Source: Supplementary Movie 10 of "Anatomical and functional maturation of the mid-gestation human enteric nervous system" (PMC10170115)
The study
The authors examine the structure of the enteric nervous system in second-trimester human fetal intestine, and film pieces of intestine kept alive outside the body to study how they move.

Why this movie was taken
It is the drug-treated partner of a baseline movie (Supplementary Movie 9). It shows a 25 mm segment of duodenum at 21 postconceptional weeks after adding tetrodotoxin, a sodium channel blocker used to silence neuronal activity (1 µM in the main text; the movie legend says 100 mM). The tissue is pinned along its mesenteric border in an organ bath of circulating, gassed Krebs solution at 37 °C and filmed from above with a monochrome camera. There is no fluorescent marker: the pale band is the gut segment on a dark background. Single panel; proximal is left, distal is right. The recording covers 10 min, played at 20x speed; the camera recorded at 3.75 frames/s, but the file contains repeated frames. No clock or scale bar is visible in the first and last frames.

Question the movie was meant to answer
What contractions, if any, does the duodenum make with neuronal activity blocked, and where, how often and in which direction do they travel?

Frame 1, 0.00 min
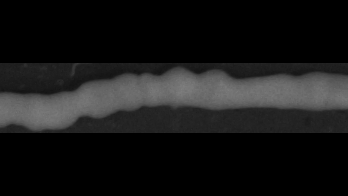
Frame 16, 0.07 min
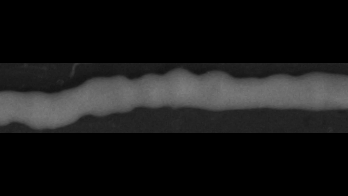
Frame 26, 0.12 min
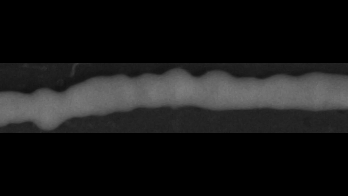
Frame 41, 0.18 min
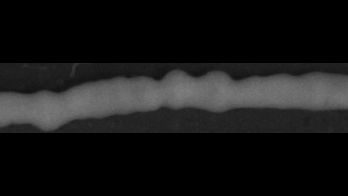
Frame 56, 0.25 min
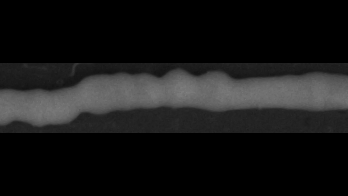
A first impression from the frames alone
A scalloped outline is acquired during the rhythmic bout and kept after contractions stop. Seen: in the first half minute the wall distal to the two tall bulges is smooth, apart from weak, briefly shifting dips. A third bulge is faint by 1-2 min and clear by 2.85 min, with a cleft on each side. These clefts pulse, then stop by about 4.8 and 6.4 min, yet the bulge and clefts are still present at 10.00 min. This goes beyond my earlier 'resting shape or steady tone' reading: the shape was mostly not there at the start, so pre-existing resting anatomy is a poor explanation. Inference: circular muscle may pass from phasic rings into sustained tone at the same sites, as if the bout left a mechanical memory. Trapped contents, viscoelastic wall creep or slow relaxation could look the same. Retained tone without neuronal spiking would bear on how immature muscle makes lasting segment boundaries.

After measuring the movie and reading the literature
A gut bulge outlasts the squeezing around it
In one piece of fetal gut treated with a nerve blocker, a bulge appeared while the wall on each side was squeezing and stayed after the squeezing stopped, yet the narrow spots beside it had opened rather than stayed clenched; what keeps the bulge is not tested.

What cannot be tested comes first. No lumen, pressure or dye is visible, and no calcium-free step follows, so the cause of the retained shape is not shown. There is one specimen and one new bulge.

What is seen is clear. The third bulge grew from about 30 px to 35 px and was still 34 px at ten minutes, against a measuring noise of 0.1-0.16 px. It is the only one of five tracked bulges with a gain over 4 px. Edge threshold, dish drift and splices do not explain it. The early wall that looked smooth was uniformly narrow.

The suggested meaning, rings passing into sustained contraction, is not supported. Five of five tracked clefts ended 2.6-4.5 px wider than when contracted. That does not prove full relaxation: all five also ended narrower than their widest state in the first minute, by 0.7 px at the proximal cleft and 3.1 px at the distal one. Weak residual tone remains possible.

My preferred account is that the wall between the clefts stopped narrowing and filled from its neighbours. Local swings there shrank as the bulge grew, it later swelled whenever both clefts contracted, and its estimated volume gain resembled the loss from the second bulge. Several measurements weaken this. More than half of the growth came before the two clefts were strongly in step, so synchrony did not start it. Only one of three bulges had clefts in step, yet the others lasted. Cycle by cycle, its gain did not significantly match loss from the second bulge (p = 0.055) or from any of four other spans. I therefore give the account about even odds, with slow wall stretch, or loss of tone in the bulge, next.

Other movies are split. Two of four opened could be tested: a 21-week jejunum without drug gained and kept a bulge, while the paired baseline gained none. The baseline cleft opened about 3 px on stopping, much as the drug-treated clefts did. A mesenteric notch marks the bulge centre throughout, so local anatomy may set the site.

The source paper reports direction and frequency only; its 150 s map shows standing columns but is too short for the quiet phase. Passively distended quiet gut is a described state in adult rabbit colon, and standing myogenic rings are known. What is left as new is a single fetal example. Calcium-free solution after the clefts fall still, with dye in the lumen, would separate the explanations.

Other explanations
1. Viscoelastic or plastic set, or loss of tone in the bulge wall itself, ~22%. For: stepwise growth that began before the clefts were in step, no significant cycle-by-cycle exchange with neighbours, prominence falling only from 5.6 to 3.9 px. Against: bulge swings with cleft contraction, so it does respond to content pressure or wall pull.

2. Sustained active tone at the clefts (the reader's view), ~15%. For: 5 of 5 clefts end below their widest first-minute width, cleft B by 3.1 px; weak tone cannot be excluded. Against: 5 of 5 opened 2.6-4.5 px from contracted width, and A ends 0.8 px above its first-minute median.

3. Fixed anatomy or pinning sets the outline, ~11% alone, likely contributes. For: the mesenteric-edge notch at x~260 stays at the bulge centre; Movie 9 has a shallow maximum at 263-266 and minima at 240 and 291-293. Against: dish marks shift -10 to -11 px between movies and wall texture matches weakly, so sites cannot be equated; prominence was absent at first.

4. Edge, drift, rotation or splice artefact, ~2%.

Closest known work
NEAREST: PMC3622892 (opened, passages): in adult rabbit colon, names passive elongation from pressure transmitted from elsewhere, and distended or occluded quiescence. Same: a gut stretch can lie distended or narrow without contraction. Left as new: the human fetal, TTX-treated case, one bulge, without the pressure record that work relies on.

PMC3989585 (opened, passages): segmentation has stationary or short-distance contractions at a myogenic pacemaker rhythm. Same: standing rings. Differs: no shape kept after they stop was found.

PMC7817771 (opened, passages): in mouse, propagating myogenic contractions can change to segmentation; contractions persist in TTX. Differs: perfused mouse intestine, no retained outline found.

PMC5319669 (opened, passages): chick embryo gut widened 22.5% over 1 h in cobalt chloride, possibly loss of circular tone. Shows embryonic tone is plausible; diffuse, not local.

PMC5401895 (opened, passages): rabbit colon ripples persist in TTX; tone changes described as generalised.

PMC11363105 (abstract only): motility turns from myogenic to neurogenic in late mouse development.

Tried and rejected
Clefts held at contracted width: rejected, 0 of 5. In-step contraction as the cause of bulge onset: rejected by timing. Cycle-by-cycle volume exchange: tested against five spans, none significant. Whole shape pre-existing: rejected, prominence -0.7 px at start. Sliding bulge: a first texture track gave 10-12 px shifts at 1.5-2.2 min, dominated by shading; the flattened track was within 3 px at 0.5-1.1 and 3-4 min but did not retest 1.5-2.2 min. Matching baseline bulges to TTX-movie bulges by texture failed. Treating Movie 9 as a clean opposite: withdrawn, because its cleft opened about 3 px on stopping, as the TTX clefts did.

